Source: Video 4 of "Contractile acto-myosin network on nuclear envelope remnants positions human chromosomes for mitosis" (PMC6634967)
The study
The authors film chromosomes in live U2OS cells, measure how widely they are scattered in space, and test whether this depends on microtubules, actin, myosin II and the LINC complex, which links the nuclear envelope to the cytoskeleton.

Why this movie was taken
It compares two cells, one per panel. Left ("Control"): a cell expressing an RFP-tagged control construct (KASH∆L). Right ("LINC-DN"): a cell expressing an RFP-tagged dominant-negative LINC construct (SR-KASH). The cells are U2OS cdk1-as, arrested in G2 with 1NM-PP1 and released to enter mitosis together; both also received the Wee1 inhibitor MK-1775 to allow mitotic entry. White is SiR-DNA, which stains chromosomes; the constructs are not shown. The source figure shows z-projections of widefield stacks. Frames are 2 min apart, played at 600x; about 13 distinct frames, no clock printed. Scale bar 10 µm. The paper does not identify the bright round spots and rings outside the chromosome area.

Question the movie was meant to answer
How does the space occupied by the chromosomes change over time in early mitosis, and does it differ between the control and LINC-DN cells?

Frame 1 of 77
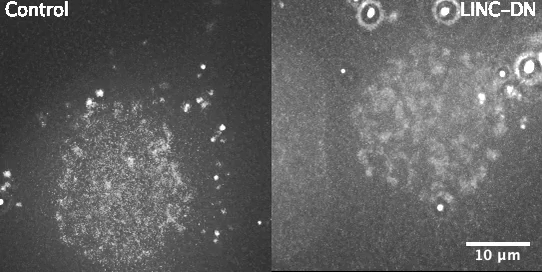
Both cells appear to be at the very start of mitosis, with chromatin still spread through a large nuclear territory, about 22 by 26 µm in the control and about 25 µm each way in the LINC-DN cell. Release from 1NM-PP1 restores Cdk1 activity, which drives condensin-dependent chromosome compaction and later nuclear envelope breakdown. The chromosomes are then freed into the cytoplasm, where spindle microtubules must reach their kinetochores, so how widely they are scattered affects how easily they are captured.

Before breakdown, LINC complexes bridge the envelope: SUN proteins in the inner membrane bind the KASH tails of nesprins in the outer membrane, which connect to cytoskeletal elements including actin. SR-KASH occupies SUN proteins and displaces the endogenous nesprins, uncoupling nucleus from cytoskeleton; KASH∆L should leave the link intact. The comparison therefore asks whether force passed through this link changes chromosome scatter.

In the control, SiR-DNA shows finely granular chromatin with a few denser patches and no separable chromosomes. The LINC-DN chromatin is more clumped, including along its rim, so it may be slightly further into prophase, though differences in focus or signal could contribute. The rounded outlines suggest both envelopes are still intact, but no envelope marker confirms this. The two territories start at similar size, so change within each cell will be most informative.

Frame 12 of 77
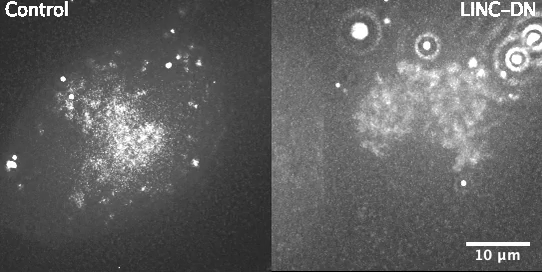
Both cells have probably passed nuclear envelope breakdown over these roughly 4 min, because their chromosomes no longer fill a rounded territory. In the control, the chromosome mass first narrows from about 22 to 15 µm, then gathers into a dense core about 10 µm across, with sparser arms flanking an indented side; the area enclosed by its outline falls by more than half. The brighter SiR-DNA signal there fits chromosomes crowding and overlapping, with condensation possibly contributing.

The LINC-DN chromosomes also draw in from one side, but form an open arch still more than 20 µm wide, without a comparable core, and their outline loses only about a third of its area. Both cells are already changing midway through the interval, so neither clearly leads, although their breakdown times cannot be matched exactly.

An intact LINC complex may let actomyosin on the envelope remnants press chromosomes inward: in U2OS cells a LINC-dependent actomyosin network contracts just after breakdown and pushes peripheral chromosomes toward the centre, even without microtubules (PMC13258745). The hollows could instead reflect spindle poles or microtubules pushing into the mass, and cell rounding could alter the projected area. One cell per condition cannot separate these.

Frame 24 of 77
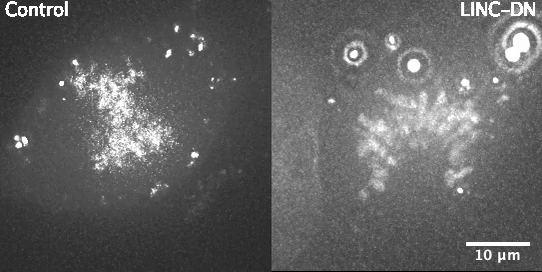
Both cells appear to be in prometaphase, and their chromosomes rearrange over these roughly 4 min with little further shrinkage of the space they occupy. The control draws in its sparse outlying chromosomes: the core and arms first merge into a bent mass, then into an oblique, waisted band that is only about 6 µm across at its narrowest. Its enclosed area stays close to its earlier value, so the first rapid inward step has paused. Kinetochore capture and early congression could now be reshaping the mass, building on any earlier inward push from the envelope.

The LINC-DN chromosomes close the gap between their two lobes, yet remain an arch about 19 µm wide with two trailing legs, enclosing about twice the control's area. Individual rods now stand out, several with their ends pointing outward, so condensation is progressing and poor compaction is an unlikely reason for the spread. The persistent hollow may hold one or both spindle poles, with microtubules pushing chromosome arms outward. In HeLa cells, early prometaphase chromosomes can form a crescent with the centrosomes at its gap (PMC5832872), but no spindle marker confirms this here. A tilted or differently oriented spindle could also widen the projected outline.

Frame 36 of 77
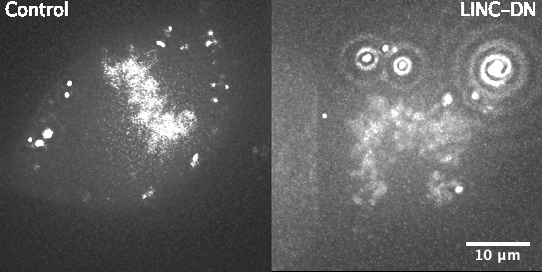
The control cell's chromosomes are congressing toward what looks like an early metaphase plate seen nearly edge-on. Over about 4 min, the chromosomes splayed at one end of the band draw in first, then those at the other end, leaving a denser, straighter band about 16-18 µm long and 5-6 µm wide along its middle. Bi-oriented kinetochores, pulled toward both poles while chromokinesins push on the arms, would narrow the mass in this way. Its ends remain ragged, so alignment is incomplete. In the last 2 min the band also shifts by nearly 4 µm, roughly across its long axis, while most bright spots around it move about 2 µm or less, so the spindle has probably begun to move within the cell.

The LINC-DN chromosomes make little progress: the arch stays about 19-20 µm wide, with both legs still extended and small groups at their tips. Rods look less distinct, probably from a focus shift, since the bright spots' rings also change, rather than decondensation. The legs may hold chromosomes still waiting for productive spindle attachment. Wide initial scatter could cause such a delay, but a differently oriented or abnormal spindle remains possible.

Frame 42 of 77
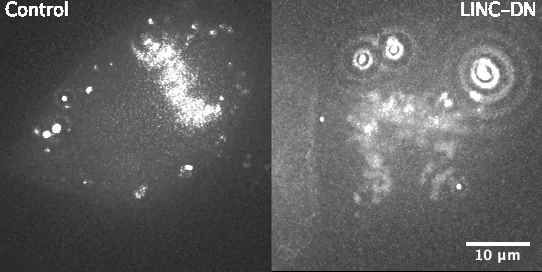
The control's chromosomes move as a group within the cell, while their alignment advances only slightly over this roughly 2 min step. The band shifts by about 5 µm, nearly at right angles to its long axis, towards one side of the cell. The bright spots around it move less and in differing directions, so simple drift of the whole cell is unlikely. Moving this way, the chromosomes were probably carried with a spindle whose axis crosses the plate; in other cells, cortical dynein pulling on astral microtubules shifts spindles like this. A change in cell shape could also contribute. The band stays about 17-18 µm long, and a tuft projecting from one end has drawn in, but both ends still flare, so the plate is incomplete.

The LINC-DN chromosomes keep their arch about 19 µm wide, with both legs still extended. The bridge thins slightly on one side, though focus may explain this, so the control's lead in gathering persists.

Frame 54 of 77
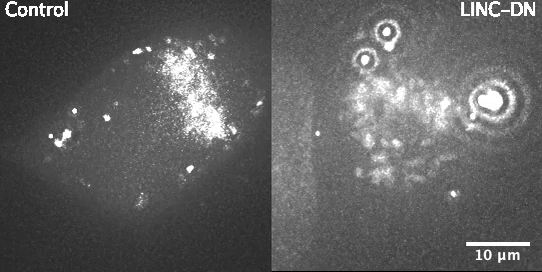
The LINC-DN chromosomes are now gathering, but around a hollow rather than into a plate. Over about 4 min both legs of the arch shorten, and the rods of one leg swing inward across its open side, leaving a loose ring about 17-18 µm across, down from 19-20 µm. In HeLa cells, early prometaphase chromosomes gather around the nascent spindle through lateral microtubule contacts before stable bi-orientation (PMC5832872). The hollow may therefore be a spindle seen partly end-on, as likely as the single pole suggested earlier. Viewed that way, even partly aligned chromosomes would look spread, so orientation still limits the comparison.

The control band straightens as its hooked end draws in, consistent with further congression. It shifts about 3 µm more, but in a direction turned well away from the previous shift, and several of the surrounding bright spots move the same way by similar amounts. Movement of the whole cell therefore accounts for much of this displacement, and the band itself turns by only a few degrees. Its late broadening probably reflects spindle tilt, focus or chromosome oscillation; no gap separates two chromatid sets, so anaphase is not evident.

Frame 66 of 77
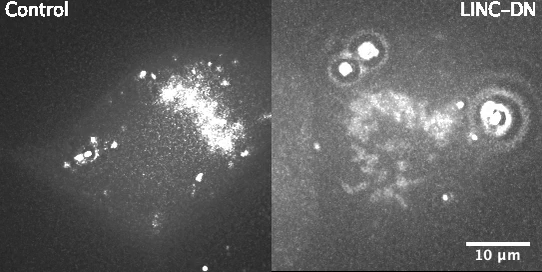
The LINC-DN chromosomes have stalled in their gathering: over about 4 min they remain spread over roughly 17-18 µm, with no plate forming. The upper arch becomes smoother and more continuous, while the opposite group breaks into distinct, branching rods, some with arms pointing outward. A few chromosomes now seem to lie within the hollow, and the side that had nearly closed opens again, so the ring I described last time was not a stable arrangement. Chromosomes are probably still making and losing spindle attachments, though different focal depths could also blur the arch and sharpen the rods.

The control chromosomes stay in a compact band about 14-15 µm long, which bends slightly and turns by some 15-20°. Most surrounding spots shift in much the same direction as the band, so whole-cell movement explains most of its displacement. They do not turn together, however, which suggests that the spindle rotates within the cell, probably through cortical pulling on astral microtubules. Sister sets remain unseparated.

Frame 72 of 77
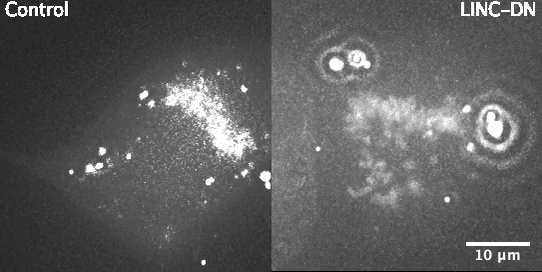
The LINC-DN chromosomes are redistributing over this roughly 2 min step without gathering overall. The curved upper group flattens into a bar about 18 µm long, while the opposite rods draw into a looser cluster, with fewer arms pointing outward and little chromatin bridging the two. The bar may be chromosomes beginning to align and the cluster those still lacking bi-orientation, but without spindle or kinetochore markers this is a guess. Anaphase is unlikely, because the groups are unequal and never formed a plate together. Changing rings around nearby spots show that focus may contribute to the blurring.

The control chromosomes hold their plate-like band, about 15-16 µm long and gently bowed, with ragged ends and no separating sister sets. Its slight lengthening is probably within measurement error. Continued cohesion fits an unsatisfied spindle checkpoint or simply too little time. About 20 min after probable envelope breakdown, the scatter difference persists in this pair, although spindle orientation remains unresolved.

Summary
Restored Cdk1 activity drives chromosome condensation and envelope breakdown; spindle microtubules must then capture and align the freed chromosomes. LINC complexes link the envelope to the cytoskeleton and could transmit an inward force around the time of breakdown.

At 0 min, both cells hold chromatin in territories about 22-26 µm across. By about 4 min, probably after breakdown, the control has gathered a dense core, while LINC-DN chromosomes form a wide arch. The control's space then changes little until about 8 min, and from 8 to 12 min its chromosomes narrow into a plate-like band 5-6 µm thick, consistent with congression. Between about 10 and 14 min the band moves some 9 µm within the cell, probably with its spindle; later shifts are largely shared with the whole cell, although the band turns by about 18° between 18 and 22 min. LINC-DN chromosomes condense into rods but stay spread: an arch until about 14 min, a loose ring at about 18 min, and two unequal groups at about 24 min. Neither cell shows anaphase.

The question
The movie answers this partly. The area enclosed by the chromosomes shrinks in both cells, but faster and further in the control. By 4 min it has fallen by more than half in the control and by about a third in LINC-DN; by about 14 min the control is down to roughly 20-30% of its start, whereas LINC-DN stays near two thirds until 12 min and ends at roughly 55-60%. Exact values depend on where the outline is drawn. The final difference lies mainly in the narrow dimension: both masses remain about 15-19 µm long, but the control's is a band and LINC-DN's covers a broad region.

The control's two steps, a fast fall and then a second one with congression, fit an early LINC-dependent push followed by spindle action. In U2OS cells, a contracting actomyosin network on envelope remnants pushes chromosomes inward just after breakdown, even without microtubules (PMC13258745). This movie does not demonstrate that force. Breakdown is unmarked, so the two cells cannot be aligned in time, projections do not give volume, and spindle orientation is unknown. Later compactness also reflects congression, and each condition has one cell.

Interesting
1. The LINC-DN arch becomes a ring, then two groups. This could reflect delayed attachment, a tilted spindle or poorly placed centrosomes. In HeLa cells a crescent forms when both centrosomes lie on one side of the nucleus at breakdown (PMC5832872), and dominant-negative KASH impairs centrosome separation in RPE-1 cells (PMC10791920). However, U2OS cdk1-as cells arrest with centrosomes already separated (PMC7262599), which makes failed separation less likely. In this study's tubulin-labelled movie, LINC-DN chromosomes surround a two-poled spindle for a long time before aligning, which favours delayed or end-on-viewed congression. The shapes are clear but the cause here is uncertain. Tubulin, centrin and kinetochore markers in full 3D, across many cells, would distinguish these, with a test without MK-1775, because premature entry can itself fragment centromeres (PMC5650293).

2. The control plate sits off-centre in a cell whose outline is rounded at frame 24 but angular by frames 54-72, with a tapering corner opposite the plate. Incomplete rounding or uneven cortical pulling could displace the spindle. I am confident of the position and fairly sure of the shape. A membrane marker, spindle marker and dynein or LGN depletion would test this.

3. The bright spots stay largely outside the chromosome mass and regroup over time. Similar spots appear in this study's other SiR-DNA movies, in cells not described as expressing these constructs, but not in its H2B-labelled movie. Dye-loaded endolysosomes are therefore a better guess than transfection complexes, though still a low-confidence one. Lysosomal labelling and untransfected cells with and without SiR-DNA would identify them.

